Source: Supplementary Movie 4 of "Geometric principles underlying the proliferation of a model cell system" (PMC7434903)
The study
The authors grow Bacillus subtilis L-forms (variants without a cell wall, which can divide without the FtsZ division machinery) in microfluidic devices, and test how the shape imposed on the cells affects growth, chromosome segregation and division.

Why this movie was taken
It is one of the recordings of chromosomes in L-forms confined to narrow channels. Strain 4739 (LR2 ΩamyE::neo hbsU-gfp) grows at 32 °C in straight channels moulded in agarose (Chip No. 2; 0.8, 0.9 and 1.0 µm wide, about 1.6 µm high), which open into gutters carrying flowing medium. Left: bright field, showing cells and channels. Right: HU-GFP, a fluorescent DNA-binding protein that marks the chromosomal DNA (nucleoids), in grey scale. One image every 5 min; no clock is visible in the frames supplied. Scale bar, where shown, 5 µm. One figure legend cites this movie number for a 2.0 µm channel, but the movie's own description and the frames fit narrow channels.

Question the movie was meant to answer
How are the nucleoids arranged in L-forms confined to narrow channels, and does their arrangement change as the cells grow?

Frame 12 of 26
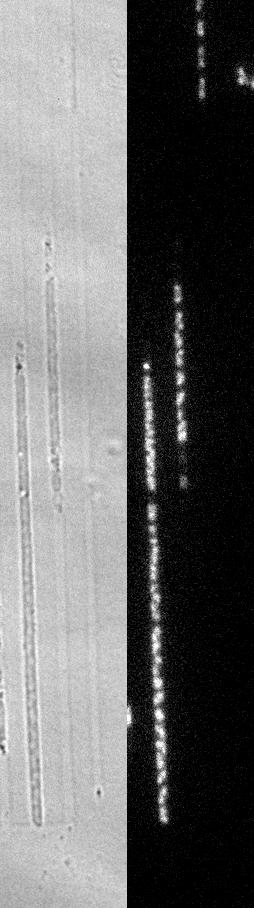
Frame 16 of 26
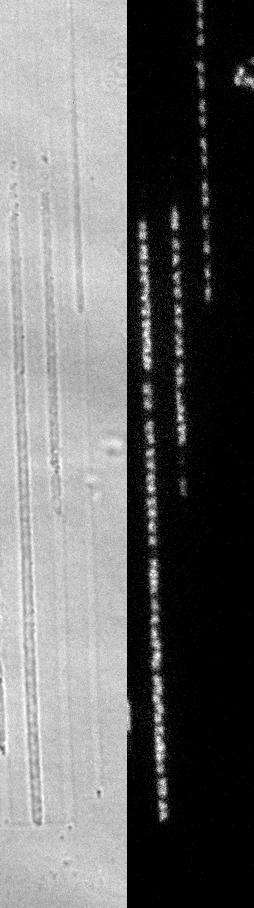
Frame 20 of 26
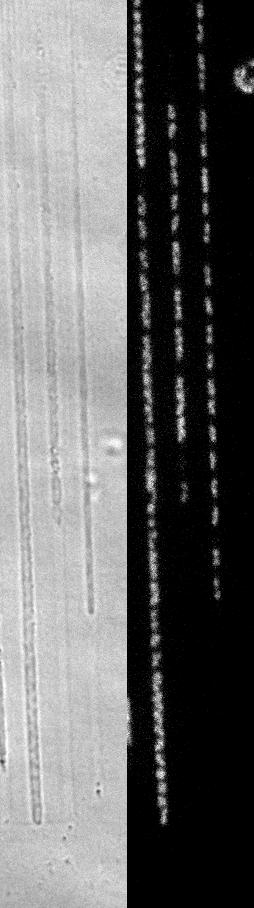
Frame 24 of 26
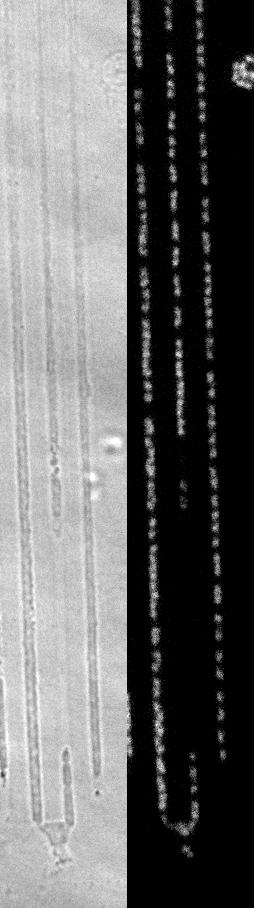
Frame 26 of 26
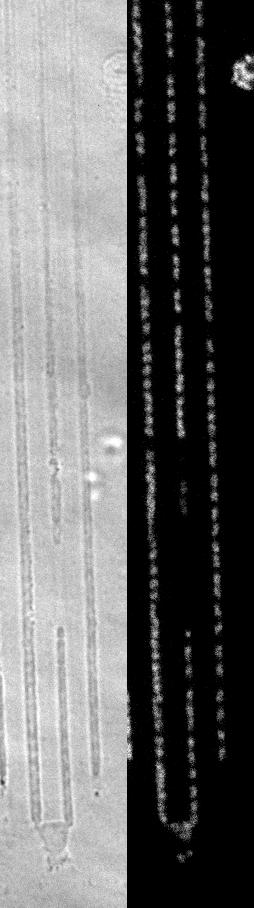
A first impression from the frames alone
The side arm lengthens too fast for its own growth and roughly fits the blocked cell's output. Seen: the arm is absent in frame 23, is a short rod in frame 24 and about doubles by frame 25. Doubling in 5 min is far faster than the 40-50 min doubling of the cells here, so an isolated lodged cell could not do this by growth. A rough estimate, taking the gutter-side cylinder to keep growing at its earlier relative rate while the main gap is nearly fixed, gives an outflow per frame of the same order as the arm's extension. DNA gaps nearer the mouth also shift farther gutterward. Inference: one L-form probably spans two channels in a U shape. However, the first DNA in frame 23 lies beside the mouth with no clear continuous DNA link, so a cell arriving and being drawn in by flow remains possible.

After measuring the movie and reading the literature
Growing wall-less cell spills into neighbouring channel
In one recorded event, the contents of wall-less bacteria filling a narrow channel began to flow out of its mouth and, with their DNA, into the empty channel next door; the paper already describes this kind of spill-over in another movie.

Bacillus subtilis L-forms have no wall, so one growing in a narrow channel fills it like a fluid. Here the row in the left channel keeps its lower end at the gutter edge for 22 frames while its other end advances. In frame 23 lumpy material appears at the mouth; by frame 24 a rod stands in the empty neighbouring channel, joined to the mouth by a bridge.

This is one event. It lacks the two tests that would settle it: a membrane or bleaching test of continuity, and a view of the row's far end.

The observation holds. The arm measures 75, 148 and 198 px in frames 24-26, against 5.5-11.5% stretch per frame in the freely growing source row. Its nucleoids shift mainly as a block, so it is pushed from its base.

Nucleoids in the source row serve as flow markers. The mouth is nearly still in 12 of 12 intervals up to frame 22. It then flows outward in 4 of 4, at about 13, 64, 38 and 32 px per frame, with four fitting windows agreeing and a flipped control failing. Meanwhile the visible far part stops and slightly reverses. About 82% of the predicted DNA flux is found in the arm and bridge. GFP runs through the bridge in 3 of 3 frames, 24-26.

Several measurements do not fit neatly. Volume supply is only 68-78% of need, and the arm's DNA density is about half that near the source mouth. Frame 23 DNA is detached from the row. Outflow drops between 23->24 and 24->25 while the arm hardly slows. The right-hand row stalls over the same minutes, unexplained. Some gutter material could therefore have joined in.

Spill-over from the filled channel remains the best reading, at about 85%. That one undivided cell spans both channels, and that its far end is blocked, are inferences.

The authors already report the phenomenon: in Fig. 5a and Movie 9, material spilling from a filled channel enters adjacent ones. There, too, the source DNA gap drifts to the gutter, in 33 frames, so 1 of 3 other movies opened repeats it; the other two could not test it. Fig. 1c shows material leaving a mouth sideways. What I did not find in the paper is this Movie 4 event, whose arm carries spaced nucleoids rather than DNA-free beads, or a measured flow reversal. Literature searches found nothing closer. It is a further, DNA-bearing example of a known device effect.

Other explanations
1. A separate gutter cell arrives and is drawn in (about 5% as whole cause). For: detached DNA cluster in frame 23; arm DNA density resembles the right-hand row (401-434 against 454-505 per px). Against: no GFP in the gutter region in frame 22 (28 units), and the source row's outflow starts with the arm. Gutter material arriving between 5-min frames is not excluded.

2. Mixed origin: spill-over plus a captured fragment or septated bleb (about 10%). For: the volume shortfall, the detached DNA and the lower arm density. Against: the DNA signal is mostly accounted for and the GFP is continuous. Width, depth or display-threshold errors could also make the shortfall.

3. Arm's own growth: rejected; 73 px gained on 75 px in 5 min.

4. Drift or splice: rejected; neighbouring channel still, frame differences uniform. Display scaling may bias DNA amounts but cannot move outlines.

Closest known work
Nearest: PMC7434903 (source paper, opened): Fig. 5a and Movie 9, same strain and device type. Same: bridge along the gutter edge, filling of empty neighbours, source DNA moving to the mouth. Differs: there the intruding material is DNA-poor and beads; here the arm carries spaced nucleoids and no beads are seen. What is left as new is this DNA-bearing example and the measured flow reversal.

PMC4244569 (opened by keyword): L-form proliferation by blebbing and tubulation driven by altered membrane synthesis; the passages returned contain nothing on growth across microchannels.

PMC13170230 (abstract only, not opened): S. aureus in submicrometre channels; walled cells.

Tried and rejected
Growth of a lodged cell alone; stage drift; single-window flow artefact. Local 120-px tracking near the mouth was unreliable (for example +85 and -16 px at rows 700 and 760, frame 23), so row-wide fits were used. An exact volume match failed (68-78%). A bright-field septum test was inconclusive at this resolution. Automatic tracking of the arm front in Movie 9 failed twice, so only its source-gap track is quantitative; the first gap track jumped to another gap and was replaced. Supplementary Fig. 2 shows material entering the lower left channel from about 105 min, but its source is out of view, so it is not counted.

